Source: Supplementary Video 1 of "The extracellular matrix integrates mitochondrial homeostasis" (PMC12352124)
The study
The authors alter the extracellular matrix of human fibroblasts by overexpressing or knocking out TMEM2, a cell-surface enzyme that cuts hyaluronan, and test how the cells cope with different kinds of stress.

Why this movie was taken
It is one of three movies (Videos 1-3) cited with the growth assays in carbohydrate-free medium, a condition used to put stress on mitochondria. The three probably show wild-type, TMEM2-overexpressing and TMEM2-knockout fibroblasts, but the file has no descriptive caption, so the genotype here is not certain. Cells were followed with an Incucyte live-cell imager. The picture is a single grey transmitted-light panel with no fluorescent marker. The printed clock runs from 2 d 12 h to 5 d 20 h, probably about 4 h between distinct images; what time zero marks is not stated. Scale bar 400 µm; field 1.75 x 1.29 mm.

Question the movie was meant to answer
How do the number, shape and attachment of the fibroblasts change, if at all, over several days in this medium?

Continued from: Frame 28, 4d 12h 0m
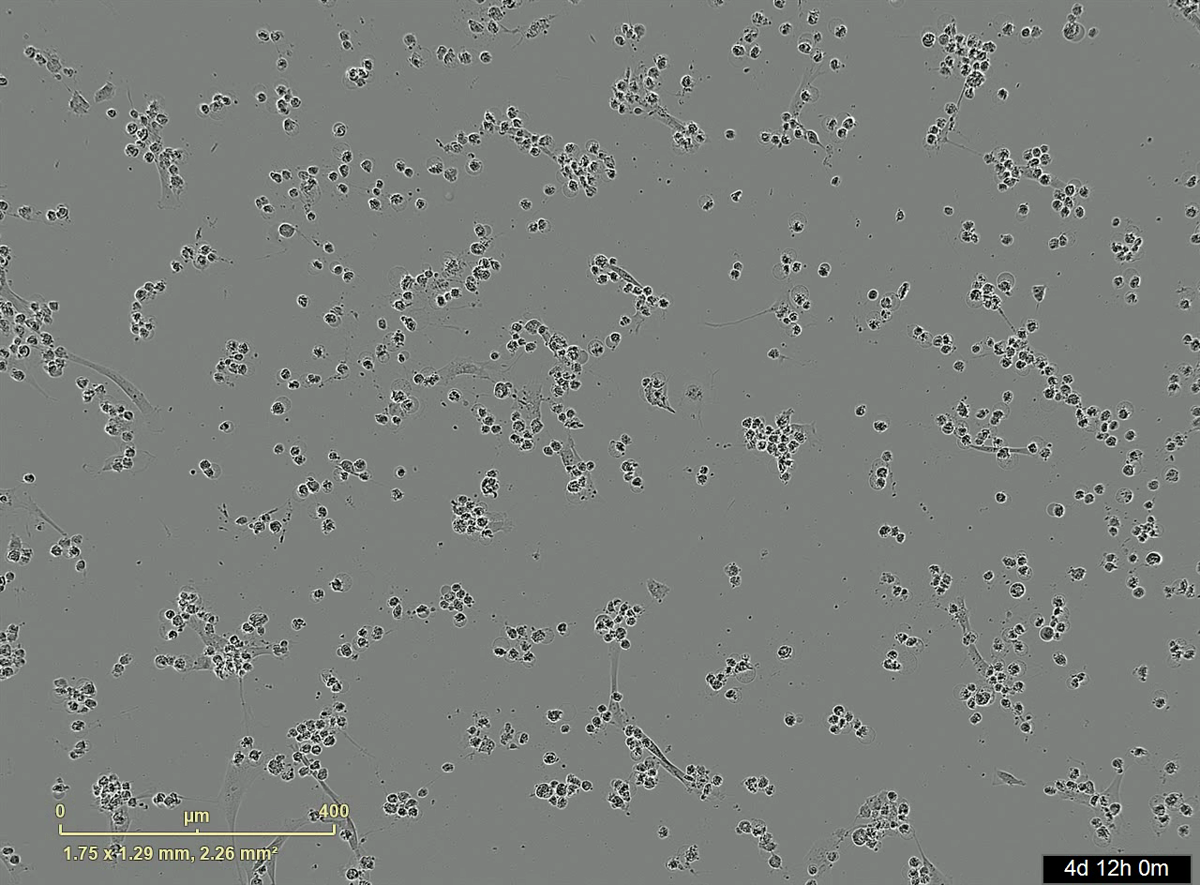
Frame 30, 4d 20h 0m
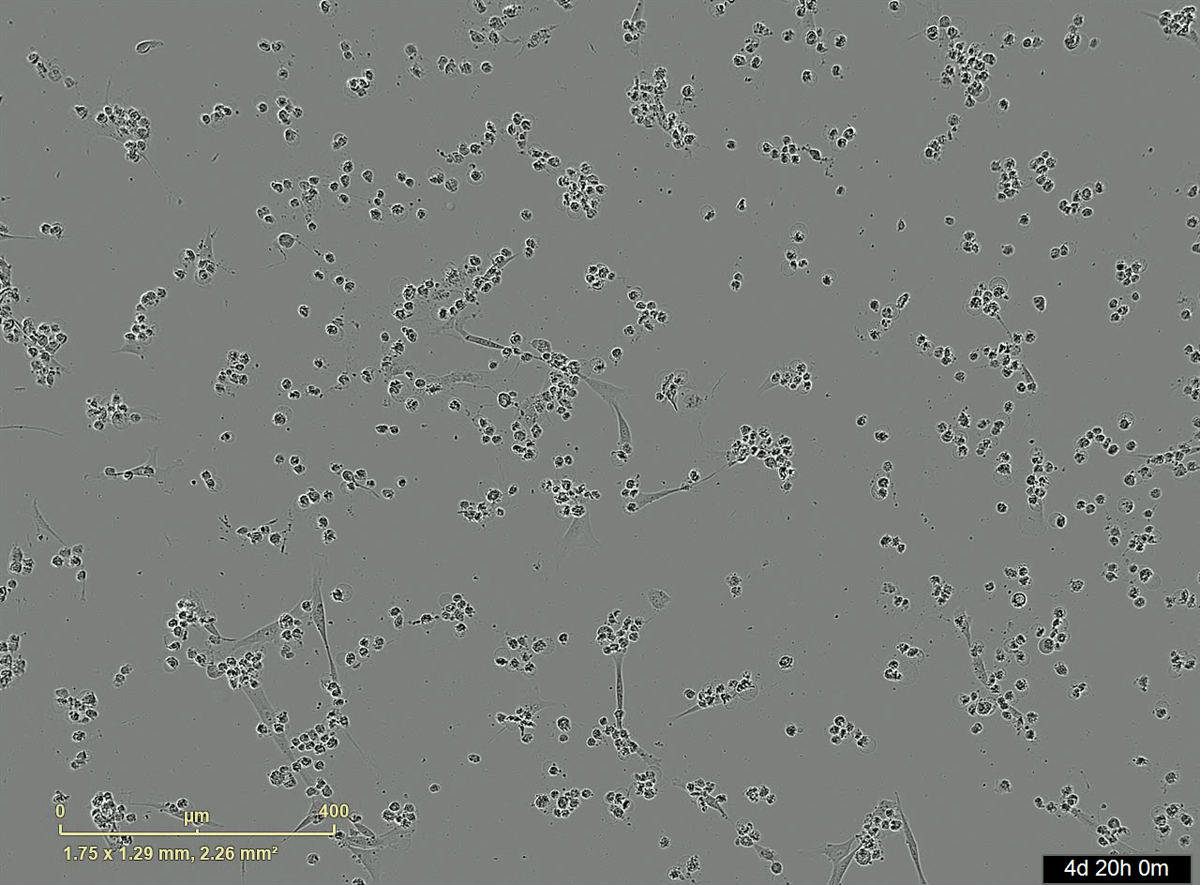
The surviving fibroblasts are spreading and polarising strongly, especially in the lower left, where the bridge that had thinned to a thread gives way to broad, flat cells. A sheet appears there within 4 hours. By the end it has become or been joined by wide links between clusters, beside a spindle cell nearly 200 µm long. That thinning therefore fits remodelling or migration better than failure. The lower-middle bridge is absent after 4 hours and back by the end, in almost the same place, so these links can be rebuilt quickly.

Survivors also redistribute dead-looking cells: the compact cluster below centre loses bodies while a group about 130 µm to its right gains some and a fan-shaped cell, suggesting transfer through the arm briefly stretched between them. Links on the right side break up.

Such spreading needs sustained ATP, probably mitochondrial. More extended cells are visible, but they may have emerged from under clusters; I see no clear division or regrowth.

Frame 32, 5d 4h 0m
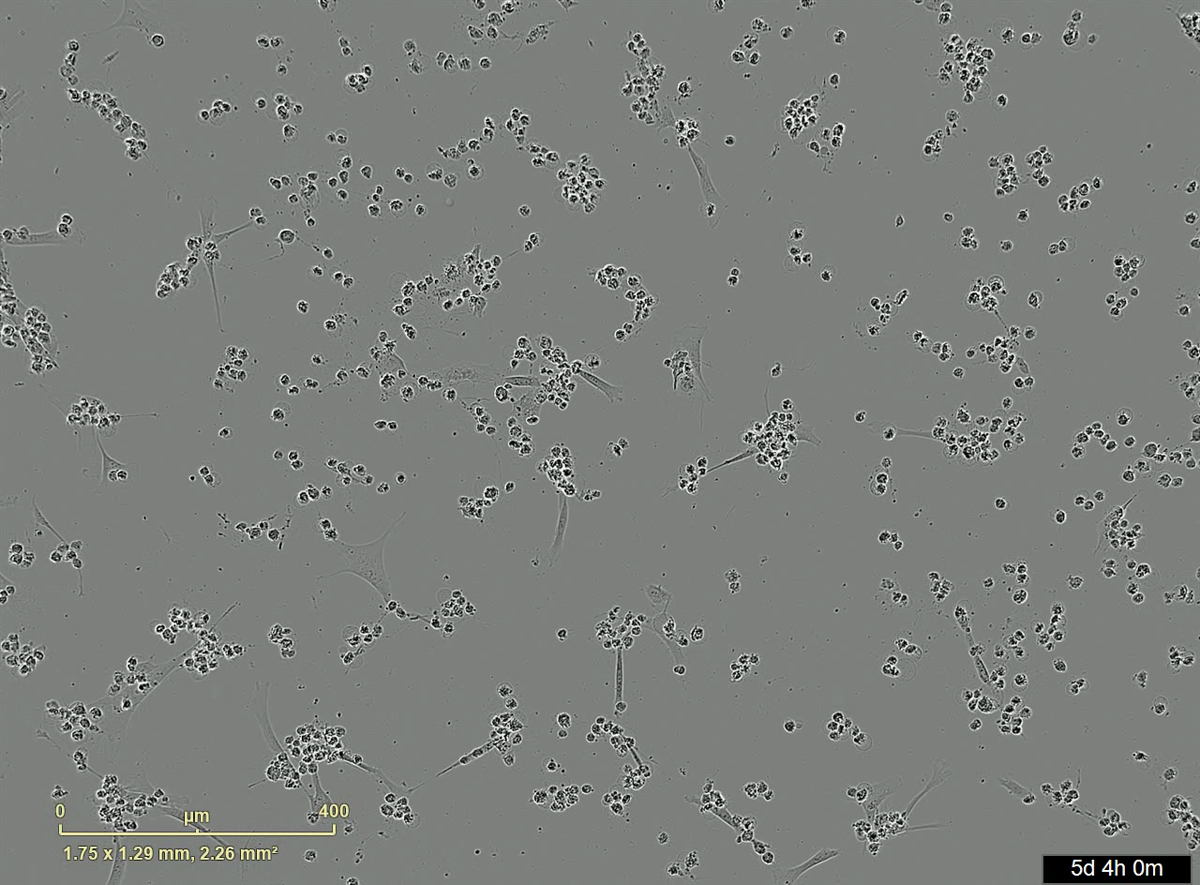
The surviving fibroblasts are still contractile, and they now merge whole clusters of dead-looking cells. In the centre right, a small group sends out long processes by 4 hours; by the end most of its bodies are gone and the larger cluster about 90 µm below has grown, with sheets and processes at its edge. Its link to the group on its left breaks within 4 hours, then returns as a taut spindle. On the right, scattered bodies likewise pack together beside a flat process.

In the lower left, the broad links disappear within 4 hours, the bodies form a loose chain, and then a compact cluster with long radiating cells forms. A broad, angular cell is newly visible above it, and a spindle cell emerges from an upper-middle cluster. The lower-middle bridge holds throughout.

I see little clear new collapse. In the upper left, one short-tailed cell rounds up within 4 hours and stays round, but its outline is smooth, without blebs, so it could be reversible detachment rather than death. The survivors are probably a tolerant subset with enough mitochondrial ATP to keep adhesions turning over. Cells coming out from under clusters could explain the extra spread shapes, and I see no clear division.

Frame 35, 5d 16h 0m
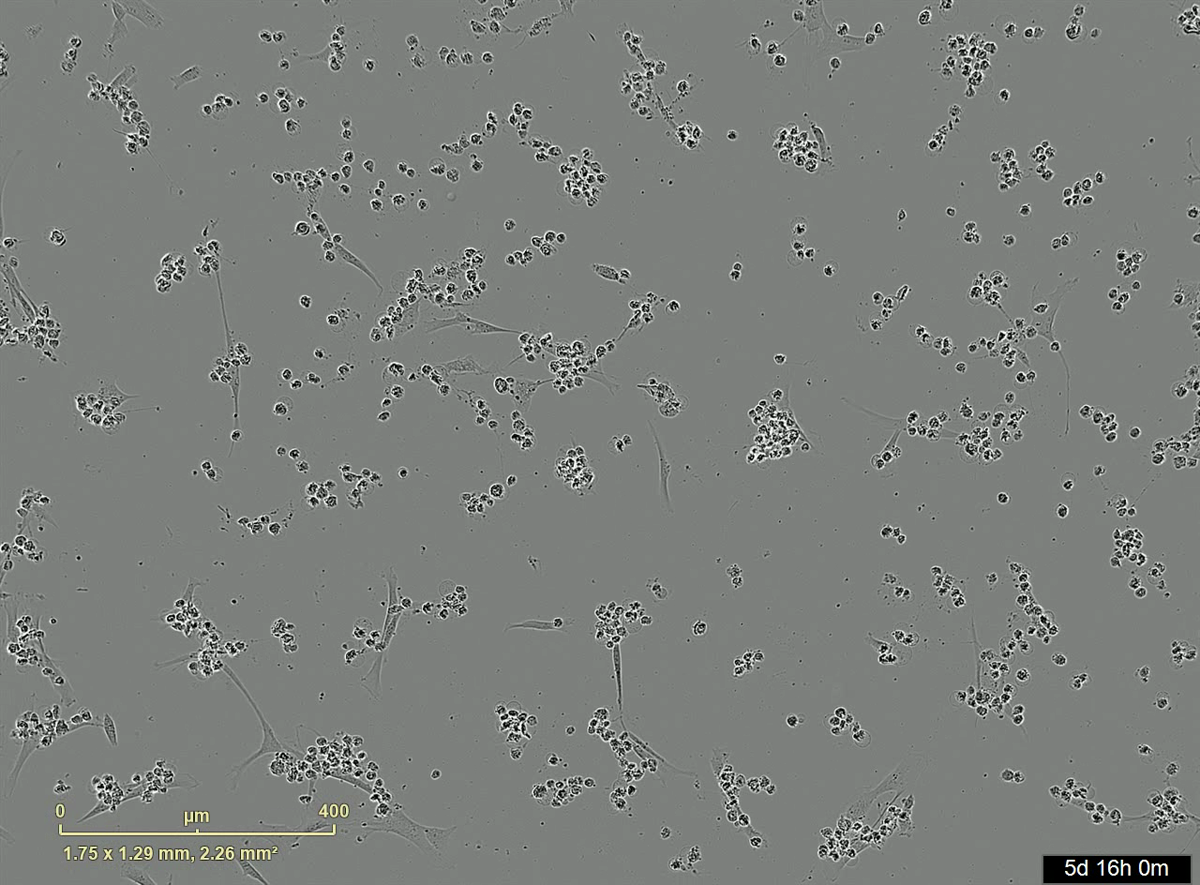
The surviving fibroblasts keep moving between clusters, gathering dead-looking cells and then leaving them. In the centre right, a traction-bearing cell brings the small left-hand group into the larger cluster over about 8 hours; by the end a slim spindle lies free nearby, probably the same cell. This again argues that surface or matrix contact, rather than engulfment, carries the bodies. An arched cell likewise drags a row of bodies, then vanishes from among them within 4 hours and leaves them stranded.

Survival is still being decided cell by cell. Beside the lower-middle cluster, a flat cell that had kept its place through the earlier losses collapses within 4 hours into a blebbing body, which then swells a clear blister. So late death continues at a low rate. In the upper left, by contrast, the smooth round cell is replaced at its site within 4 hours by a spread cell, probably the same cell respreading, so rounding alone is not proof of death.

The lower-middle bridge disappears within 4 hours and is back by the end, nearly in place, while the new lower-left link lasts at least 8. Survivors may prefer existing clusters or matrix tracks. Their adhesion turnover implies adequate, probably mitochondrial, ATP, yet rounded cells dominate, with no clear division or regrowth.

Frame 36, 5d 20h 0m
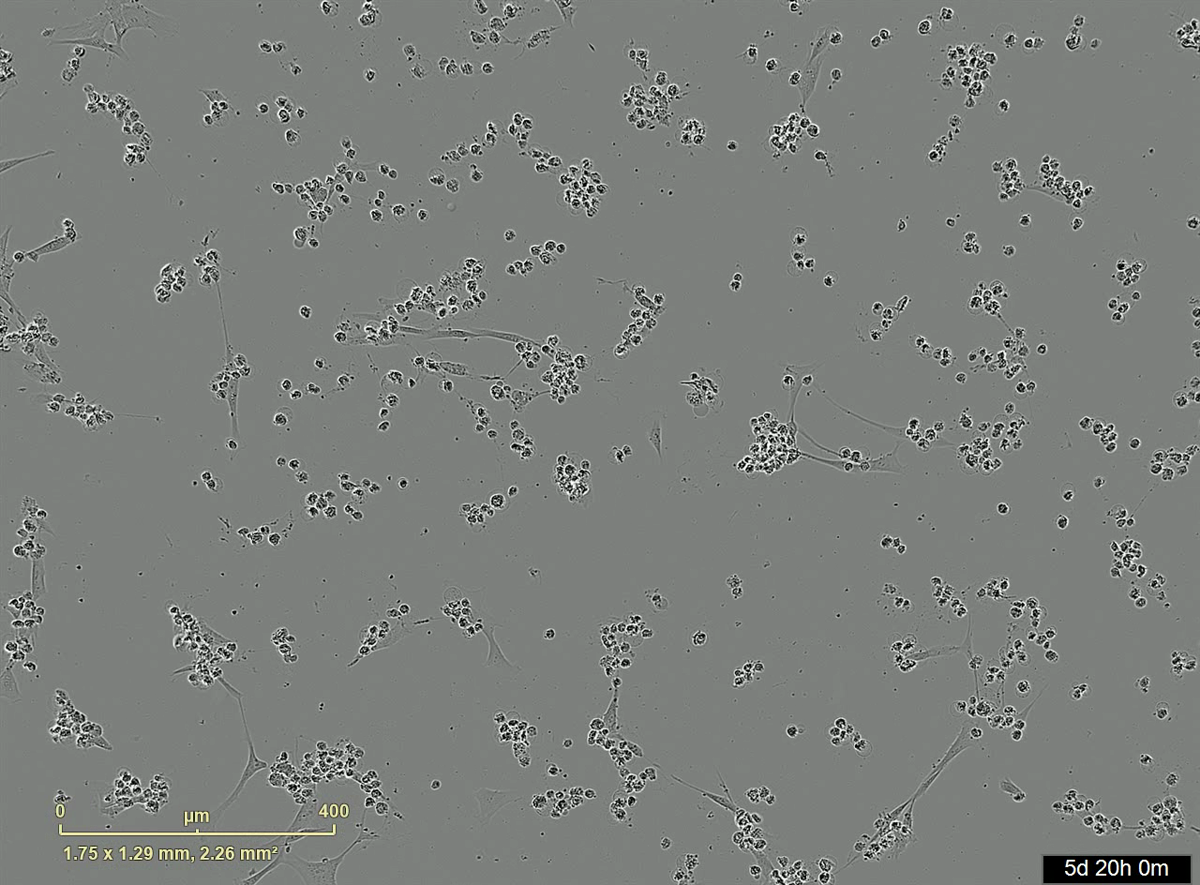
The surviving fibroblasts are still active at the end of the movie, extending new tension-bearing links within 4 hours. In the centre left, a tapered cell gives way to a strand of about 230 µm between two clusters, possibly two cells end to end. The ruffled bottom group sends a taut process nearly 200 µm to the cluster above, and the compact centre-right cluster gains long arms and a sheet. In the upper right, two groups are drawn together beside a flat cell.

Other survivors retract: a free spindle near the centre shortens by about half but stays attached. A smaller one above it seems to join a nearby group, leaving a thin trailing thread, while that group loses its link to the central cluster.

Overall, early mass collapse left a motile minority, probably sustained by mitochondrial ATP, with no clear division or regrowth. Whether TMEM2 status sets that tolerance requires the other two movies.

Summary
Fibroblasts stay flat by pulling on integrin adhesions with actomyosin, which costs ATP. Without carbohydrate, that ATP must come mainly from mitochondria. From 0d 0h the cells fill in the field, and at 2d 4h they form a nearly confluent, spread layer. The first patches round up by 2d 8h, and at 2d 12h several hundred rounded bodies lie among the remaining strands. By 3d 0h most cells are rounded. Individual cells go from spread to blebbing within 4 hours around 3d 4h, and some rounded bodies gain clear blisters. This fits apoptosis-like death followed by membrane failure, but there is no death marker.

From 3d 8h the system is mainly a motile minority among persistent dead-looking cells. Survivors crawl, drag bodies into clusters and sometimes leave them behind. Losses become rare but do not stop: one long-attached flat cell blebs between 5d 4h and 5d 8h. Survivors form long links, break and rebuild them, and merge clusters, and at 5d 20h they still extend strands of about 200 µm. Their adhesion turnover implies continuing ATP supply, probably mitochondrial. I see no clear division or regrowth after the collapse.

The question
Spread shape and attachment first increase and then fall abruptly. By a rough texture measure, spread cells occupy a little over half the field at 2d 4h, about 20% at 2d 12h, 9% at 3d 0h and 5-6% from 3d 16h to the end. A minority stays attached, becoming long and thin or sheet-like and bridging clusters; 4d 20h and 5d 20h show this best. Total living number is uncertain, because dead-looking bodies persist, clusters hide cells, and rounding can probably reverse.

The two companion movies behave differently. In Video 2 the cells stay spread and reach a dense, aligned sheet by 5d 20h. In Video 3 patches round up from about 2d 8h, but many cells persist and form dense strands. The collapse is therefore specific to this culture, and density alone is a weak explanation, since Video 2 becomes denser without collapsing. If the three movies are the three genotypes in the same medium, the difference could reflect TMEM2 status, but none is labelled and each is a single field.

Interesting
1. Survivors gather dead-looking cells into clusters, compare 3d 8h with 5d 20h. Sticky matrix, perhaps hyaluronan, could couple them, or survivors could be attempting to engulf them. I am confident of the gathering, not of its cause. Hyaluronidase, integrin blocking and a pH-sensitive dye on the dead cells would separate these.

2. Two days of spread growth end in collapse within about 8 hours, yet a minority lasts for days. Shared fuel or reserves may cross a threshold, with cells differing in mitochondrial capacity or adhesion; a handling or medium change is possible. I am sure of the timing, unsure of the reason. Medium assays, single-cell ATP and membrane-potential reporters with a death dye, and restoring glucose would test it.

3. The lower-middle bridge recurs on nearly the same line: a process at 3d 16h, a fine thread by 4d 8h, and a cell at 4d 12h, at 4d 20h and again by 5d 16h. A retraction fibre or deposited matrix may guide survivors; cells can modify their environment by depositing signals (PMC8257581). One cell repeatedly retracting is possible, so confidence is moderate. Faster imaging of labelled cells, with fibronectin and hyaluronan staining, would test this.

